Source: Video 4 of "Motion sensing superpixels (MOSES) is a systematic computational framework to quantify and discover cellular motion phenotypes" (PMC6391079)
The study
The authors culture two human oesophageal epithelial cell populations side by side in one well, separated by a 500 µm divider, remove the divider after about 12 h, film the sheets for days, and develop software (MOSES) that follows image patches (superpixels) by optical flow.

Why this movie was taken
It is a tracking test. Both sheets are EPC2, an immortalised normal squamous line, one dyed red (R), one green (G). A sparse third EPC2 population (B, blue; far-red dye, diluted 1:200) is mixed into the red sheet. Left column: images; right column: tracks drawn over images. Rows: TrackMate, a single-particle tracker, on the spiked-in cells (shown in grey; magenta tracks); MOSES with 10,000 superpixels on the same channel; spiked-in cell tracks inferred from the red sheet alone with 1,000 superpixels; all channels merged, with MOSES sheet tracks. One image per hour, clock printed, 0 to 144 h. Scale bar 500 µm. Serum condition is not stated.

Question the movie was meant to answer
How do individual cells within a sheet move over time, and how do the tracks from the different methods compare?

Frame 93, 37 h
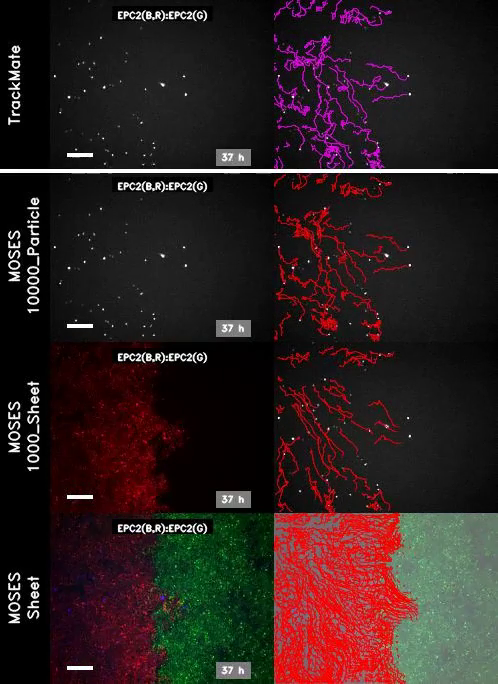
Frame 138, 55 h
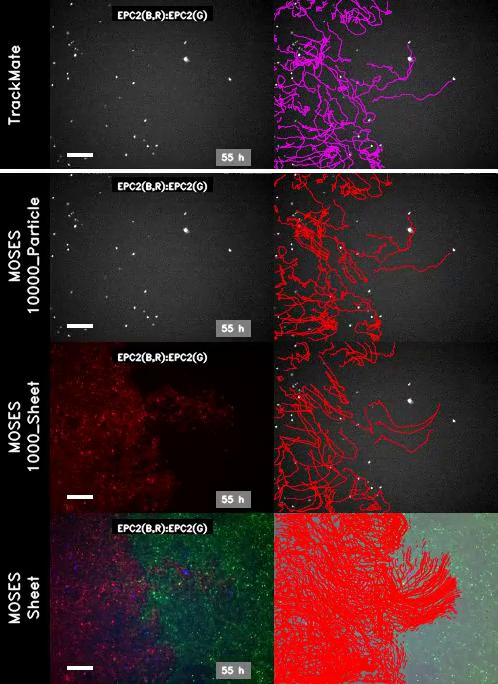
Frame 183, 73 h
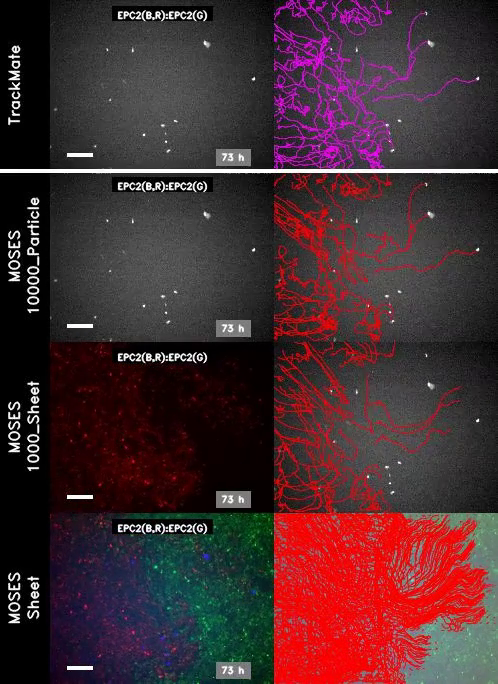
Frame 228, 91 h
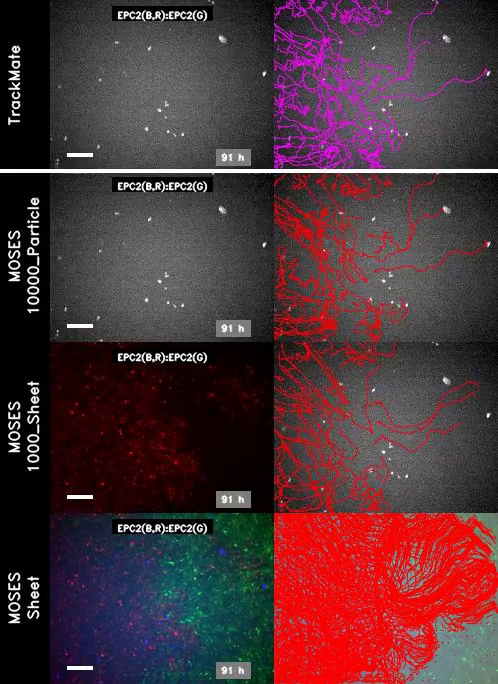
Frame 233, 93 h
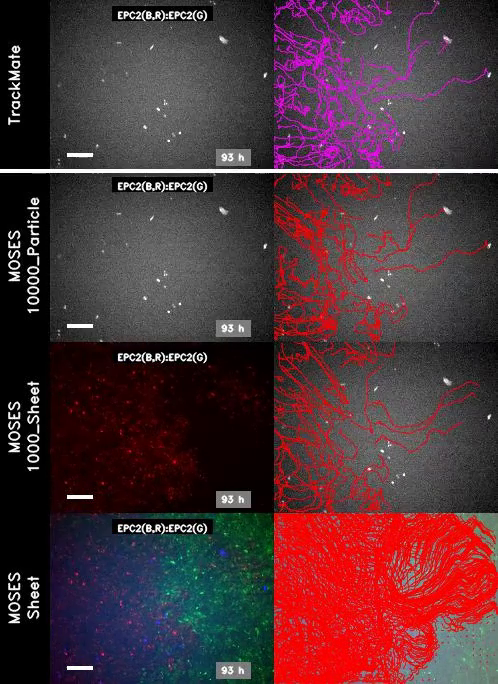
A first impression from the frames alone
An R tongue is drawn out, loses its neck and leaves an R island inside G of the same line. Frames: R protrudes from about 28 h, reaches about 1.7 mm by 55 h, its neck fills with G cells by 73 h, and scattered R cells remain inside G to 144 h. The leading B cell moves at about the speed of the surrounding G. Inference: after a short active push, passive transport by G's flow, with the base withdrawing, explains the stretching and break better than sustained invasion. Collective flow alone could thus disperse cells over millimetres without any difference in identity.

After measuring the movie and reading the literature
Parting cell sheets carry off a small tongue
In one well where two dyed sheets of the same oesophageal cell line met, a tongue of red cells that had entered the green sheet was carried more than a millimetre further and thinned as the two joined sheets flowed apart from their meeting line, without clear proof that it was cut off.

This is one tongue in one well; no other EPC2:EPC2 panel (0 of 4) shows a comparable one. Two points claimed at first do not hold firmly: that the patch is cut off, and that an active push came first.

Two sheets of one squamous line, dyed red and green, close their gap. At about 28 h a small red tongue enters green, reaching about 1.65 mm by 55 h. Green signal inside it rises to 0.86 of the flank level, so it is diluted as it lengthens.

Three far-red cells in the tongue give an independent reading. Until 41 h the lead cell outruns green ahead of it by 21.5 ± 8.0 µm/h, but the second cell, the upper cell and the red front do not; all three cells outrun green averaged all around them, a looser comparison. A push is therefore likely for the leader and open for the tongue. From 41 to 76 h none of the three cells, nor the red front, keeps ahead of the green in front of it. A particle carried only by green from the leader's position at 41 h goes 1033 µm against 1096 observed. Against this, at 41-50 h the second cell still exceeds green around it by 35 ± 8 and the leader by 9-19 µm/h, and the green-only particle fails for the second cell.

The flow itself is clear. Before 32 h the sheets converge; by 40-50 h red moves back at about 41 µm/h and green moves away at about 42, parting at the contact line. The tongue lies across that divergence and its base withdraws, which fits stretching rather than pushing from behind. Velocities do not show force.

The neck is not simply filled by green. It is carried 0.5-0.65 mm upward, to the field edge and under the printed label, while thinning. Red in the gap stays near 0.3 of sheet level at 73 h, so 'nearly cut off' is fair and 'island' is unproved.

The switch in flow is also seen in the EPC2 panels of Videos 1 and 6 (perhaps one well), brief and one-sided in Video 2 with serum, absent without. The paper's Fig. 3A plots a reversal for another EPC2:EPC2 well without discussing it; its text reports coalescence and non-invading boundaries. MDCK sheets are known to change from convergent to divergent motion on fusing, without mixing (PMC9276766). What is left as new is the stretching of a tongue between like sheets, seen once.

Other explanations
(a) Sustained invasion after 41 h (about 15%). For: slip of 35±8 µm/h for the second B cell and 9-19 for the lead at 41-50 h with G around them. Against: no excess over G ahead in 3 of 3 B cells, and the R base moves backward.

(b) Passive from the start, the tongue arising from an uneven contact line and local swirls (about 25% for the early phase). For: no slip against G ahead for 2 of 3 B cells or the red front at 28-41 h. Against: the lead B cell, and its G-only tracer from 28 h falls 1.2 mm short. Early G windows are few and noisy.

(c) The neck stays connected, dim or out of view (about 45% as a statement about the break; compatible with the main account). For: red index about 0.3 in the gap; the neck moves to the top edge and under the label. Against: dye loss alone would not leave the gap dimmer than the patch beyond it.

(d) Crosstalk or overlay. Against: far-red B cells trace the tongue, and G is darker inside it early; G windows held under 10% red.

(e) Stage drift. Against: R and G move in opposite directions at once.

(f) A dye-related difference between the sheets: not testable in this well.

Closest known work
Nearest: PMC9276766 (opened, passages read), MDCK tissue collisions. Same: sheets of one cell type meet; 'convergent motion became divergent' from a 'center of expansion', and the pair comes to act as one larger tissue; in three-tissue 'escapes' a stream necks down by co-migration, not invasion. Different: no mixing in two-tissue collisions; escapes need a third tissue. Left as new: one tongue of a sheet lying across the divergence between two like sheets, stretched and diluted until nearly cut off.

PMC6391079 (source, opened): same assay and line; plots a reversal for another EPC2:EPC2 well, no tongue.

PMC7757824 (abstract seen only): model of spreading with fingers and of collision of different cells; differs in cell identity.

PMC11348062 (abstract seen only): advection-like flow in 3D collective invasion; different setting.

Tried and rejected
Stage drift. Misregistration of channels. Optical overlay. G filling the neck in place (replaced by upward sweep plus thinning). A purely passive account from the start: weakened, not excluded, after all three B cells and the red front were tested. A clear early push for the tongue as a whole: not kept, since only 1 of 3 B cells shows it against both references. G-only tracer for the second B cell: failed. Repeat of the tongue in other EPC2 panels: 0 of 4. A first run of the cross-movie flow measure gave no output; rerun with fewer points, it found the known switch in the main movie (-18 at 26 h, +34 µm/h per mm at 47 h). Searches of titles and abstracts found no report of this break-up.

